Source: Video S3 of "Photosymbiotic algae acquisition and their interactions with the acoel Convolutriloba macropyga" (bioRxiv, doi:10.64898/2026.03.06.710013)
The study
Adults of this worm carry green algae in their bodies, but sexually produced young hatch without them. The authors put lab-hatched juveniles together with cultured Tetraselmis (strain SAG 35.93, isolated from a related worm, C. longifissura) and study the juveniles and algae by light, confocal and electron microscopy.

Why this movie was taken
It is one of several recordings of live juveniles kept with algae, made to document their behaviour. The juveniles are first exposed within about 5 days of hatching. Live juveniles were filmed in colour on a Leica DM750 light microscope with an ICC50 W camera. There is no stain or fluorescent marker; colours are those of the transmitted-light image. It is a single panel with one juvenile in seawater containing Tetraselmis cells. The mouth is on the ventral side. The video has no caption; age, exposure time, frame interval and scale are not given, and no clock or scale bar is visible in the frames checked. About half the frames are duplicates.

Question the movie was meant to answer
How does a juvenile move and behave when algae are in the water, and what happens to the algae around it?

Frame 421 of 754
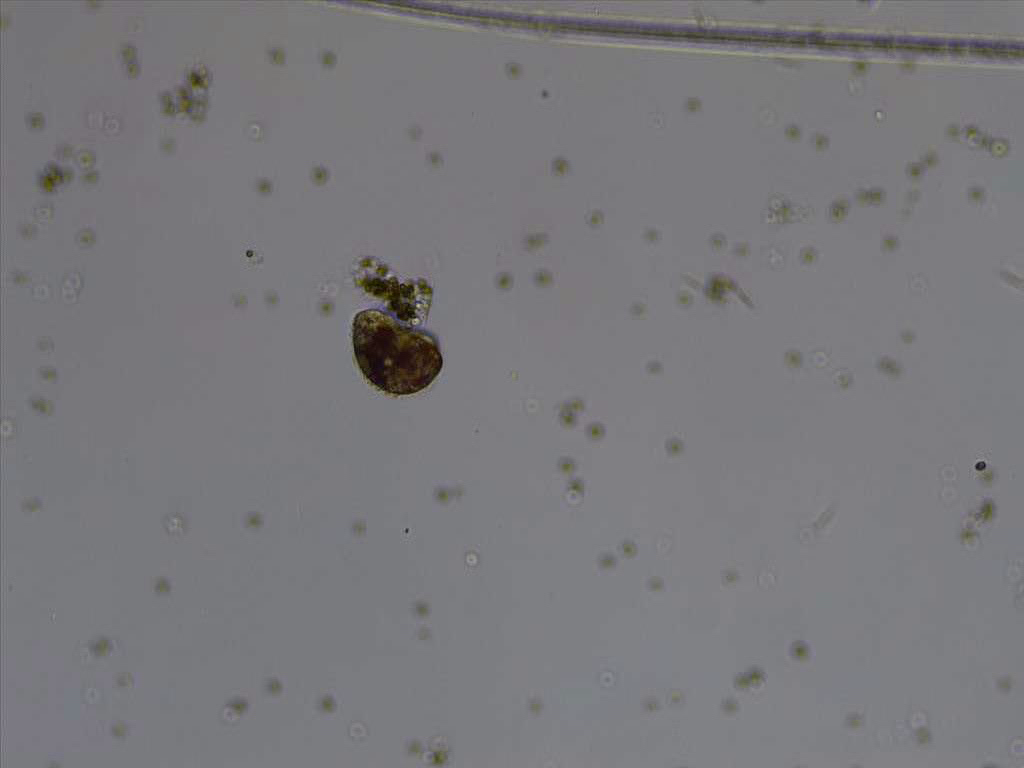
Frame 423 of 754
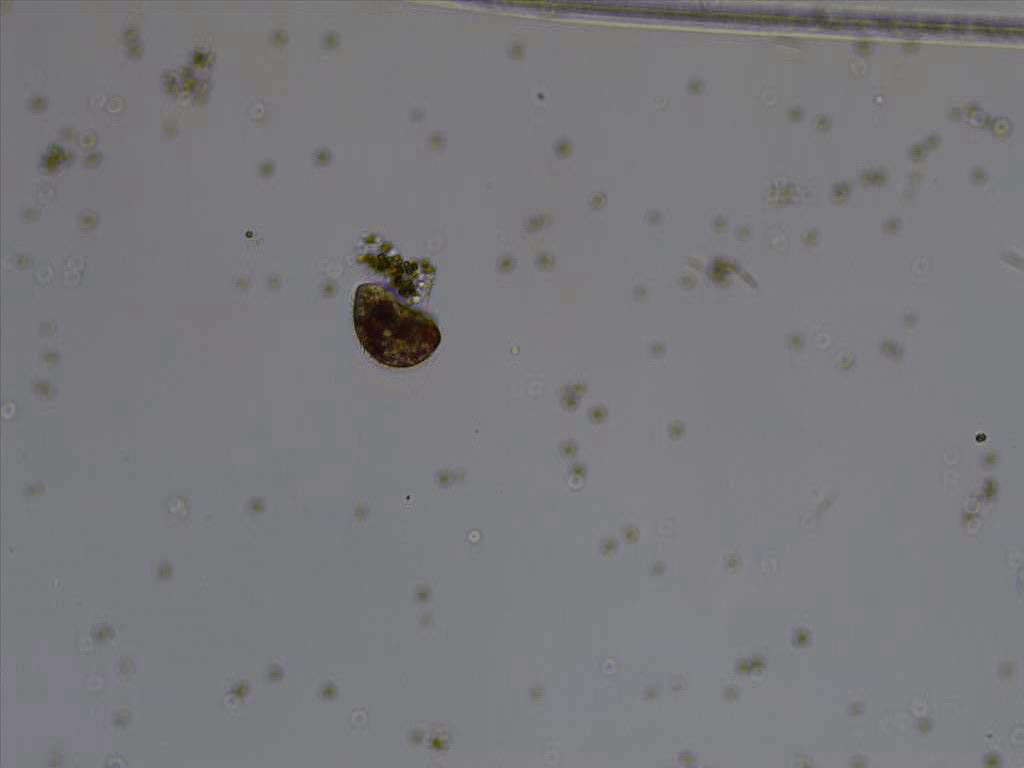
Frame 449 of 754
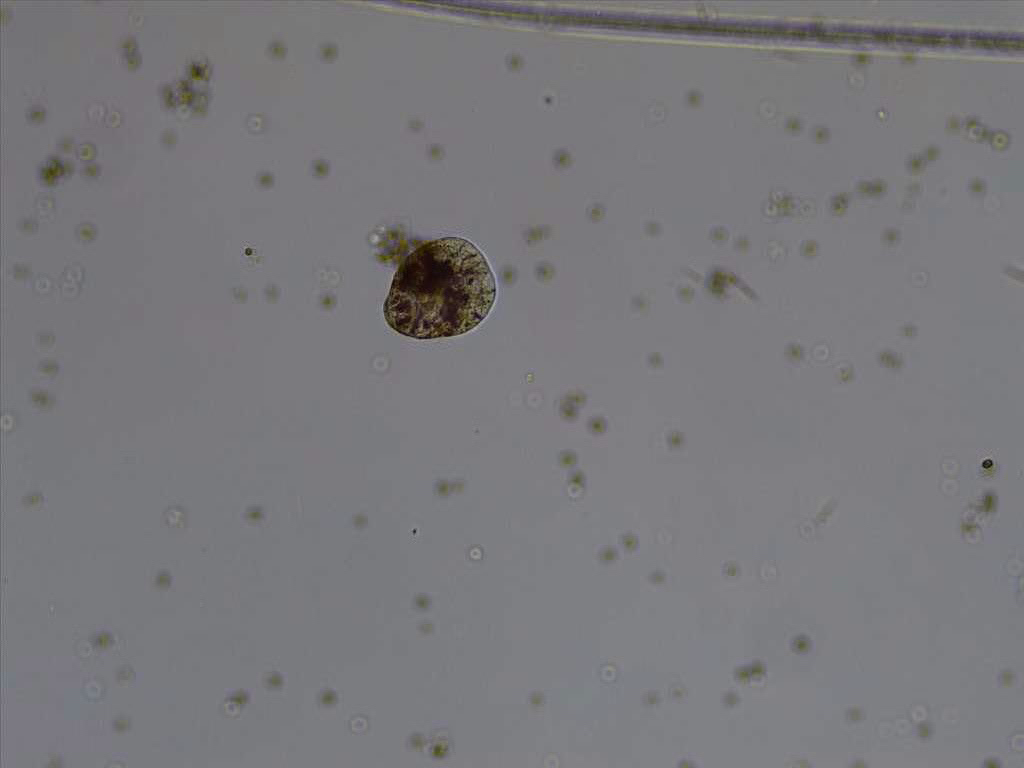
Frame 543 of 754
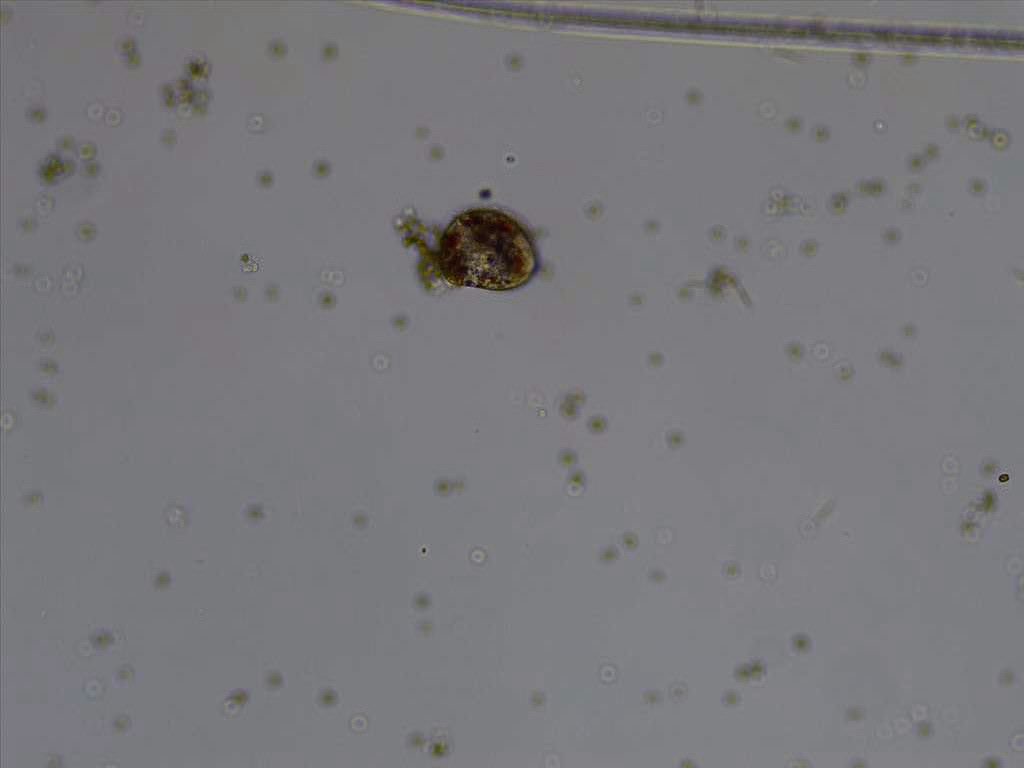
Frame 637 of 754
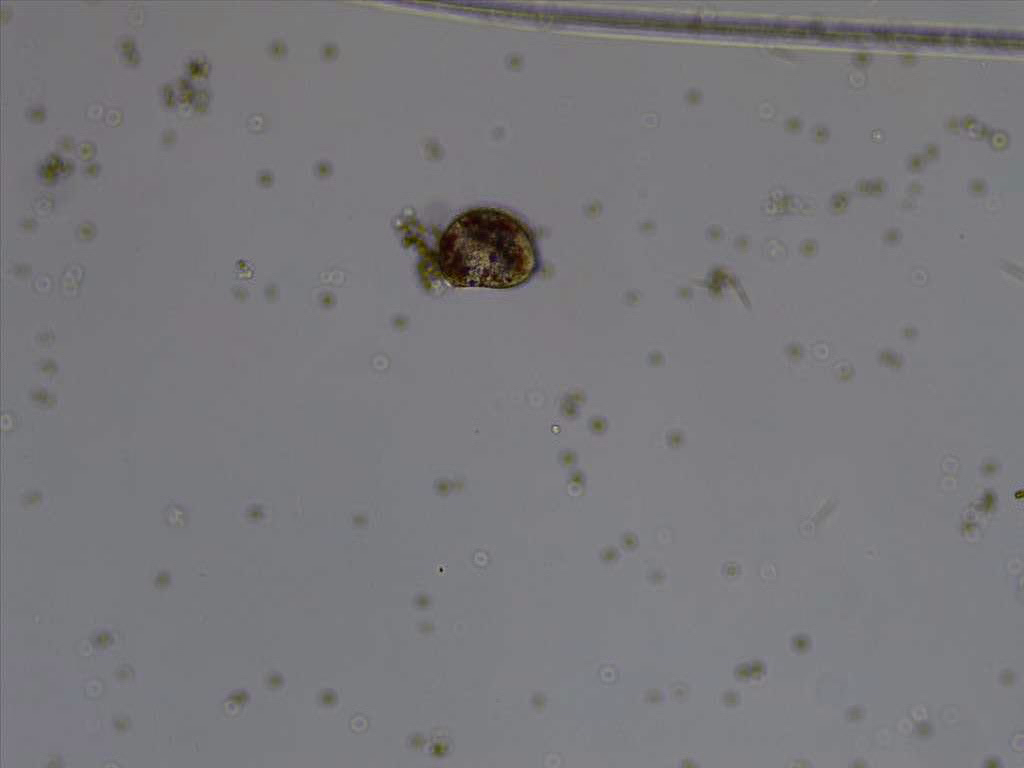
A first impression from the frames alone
A rounded alga or particle is carried along the body edge toward the existing clump, slowing and defocusing as it nears it. Seen: the object reaches the margin by about frame 538, sharp and dark, then moves along the convex edge toward the branched clump. It covers progressively less distance per interval and fades out of focus by about frame 645. Inference: surface cilia may convey cells round the body toward the side where algae accumulate, with slowing from a weakening current or mucus drag. This is a possible recruitment route to the clump. Joining the clump is not seen, and passage to another depth is equally possible.

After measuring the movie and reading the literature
Resting worm draws an alga along its edge
A young worm that had stopped moving drew one resting alga from its place and along the body edge until it blurred beside the algal clump; in one other worm, in a sister movie, the current came in at the head and left at the tail, so being drawn in did not by itself mean being caught.

What cannot be tested here comes first: there is no ciliary arrest, no inert obstacle, no mucus stain and no second focal plane. The movement is seen; its motor and depth direction are inferred.

A young acoel worm stops after circling, and a green alga that had been lying still is drawn to it. The first reader noticed it only when dark and sharp at the worm's edge. Followed backward, it is one of the settled algae: it sits in one place in every sampled frame from 1 to 461, then accelerates from 0.06 to 1.7 pixels per frame. It moved 50 pixels while 106 distant blobs moved a median of 0.4, so the stage did not carry it. It is also an exception: of six settled blobs at similar distance only this one moved more than 10 pixels, and two cells beside the right flank stayed put.

At frames 533-537 it crosses the focal plane. Its fringe turns from green to blue and its image spreads about fivefold, probably because it rises from the floor. It slides along the convex margin, slows to about 0.3 pixels per frame and is last reliably seen between body and clump. Joining is not shown.

Is this a route to the clump? One cell ended beside it, which fits. A smaller particle came in, turned away without touching the worm and left, which does not. Video S1 shows the flow around one straight worm: 19 of 21 front tracks approach and 36 of 39 rear tracks recede; under stricter filtering 52 of 52 run rearward. The pattern turns with the animal. These tracks share one flow, so they are one strong case. Side tracks in S1 are mixed (9 in, 6 out). In S3 itself the same count does not show head-in, tail-out transport (rear: 2 in, 0 out), and the folded body made its axis unstable. S2 shows inflow by eye.

The simplest account is that the swimming cilia of a parked juvenile pump water along the body and can lift a loose cell. The cells are reported not to swim. Slowing fits leaving the fast layer; mucus drag remains untested.

The preprint already reports flow toward the animal, likely ciliary. What it leaves out, in the passages read, is departure at the rear and lift-off beside a parked worm. Both are expected from held larvae and attached ciliates. The residue is modest: inflow alone is not capture. Beads, two-plane imaging and counts of retained against shed cells would decide.

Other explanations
Dedicated recruitment route to the clump: about 12%. For: the 1 cell followed does end beside the clump. Against: joining is not seen; 1 small particle turned away; 1 S3 track leaves below the worm; S1 tracks leave rearward, though that worm has no clump and so tests the route only indirectly. A through-flow could still feed a sticky clump.
Mucus drag as the cause of slowing: about 10%. For: a coherent clump is present. Against: slowing goes with defocus, and a particle that never touched the worm also slows and blurs. Untested.
Alga swimming by itself: about 4%. For: it alone moved while its settled neighbours stayed. Against: still until the worm parked; the paper reports these cells as non-swimming.
Stage drift, focus change or background current: about 3%. Against: settled algae keep place and blur. A weak background drift of floating particles does exist in S3.
Sinking rather than rising: about 10% for the vertical sign only.
These are not exclusive (slowing, motor and depth are separate questions), so they need not sum to 100%.

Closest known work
Nearest opened: PMC3751302 (passages read), pilidium larva. External cilia make a swimming and feeding current that carries algae past the body; held larvae draw cells from a broader upstream region, and capture needs a separate active step. Same: body current draws in and passes cells. Differs: nemertean larva held by suction, suspended cells, no lift from a floor.
PMC12854670 (passages read): attached ciliates in models and data; fluid drawn to the front with a trailing plume. Differs: single cells and theory.
PMC7200650 (search summary only): coral surface cilia make vortices. PMC4183113 (search summary only): Symsagittifera-Tetraselmis review, not checked for flow.
Left as new: a counted head-in, tail-out transport in one acoel juvenile (S1) and one settled alga lifted beside a parked one (S3). No acoel flow measurement appeared in the searches, which cover open titles and abstracts only.

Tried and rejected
Final position after about 650: a check used frames 700 on as background, and the other difference image was dominated by a 5-8 px body shift, so neither is used. A check tracking after 523 jumped onto the worm edge; the later path comes from a check. A check values under 85 px lie on the body, clump or flank and are tracker jumps. The S3 sector count did not reproduce the S1 pattern and is unreliable. Speed against distance in S1 mixed real tracks with jitter of settled cells. Captured versus shed cells in S1 were not counted because tracks break at the body. S2 was viewed, not counted. Playback rate and scale are unknown; speeds are pixels per file frame.

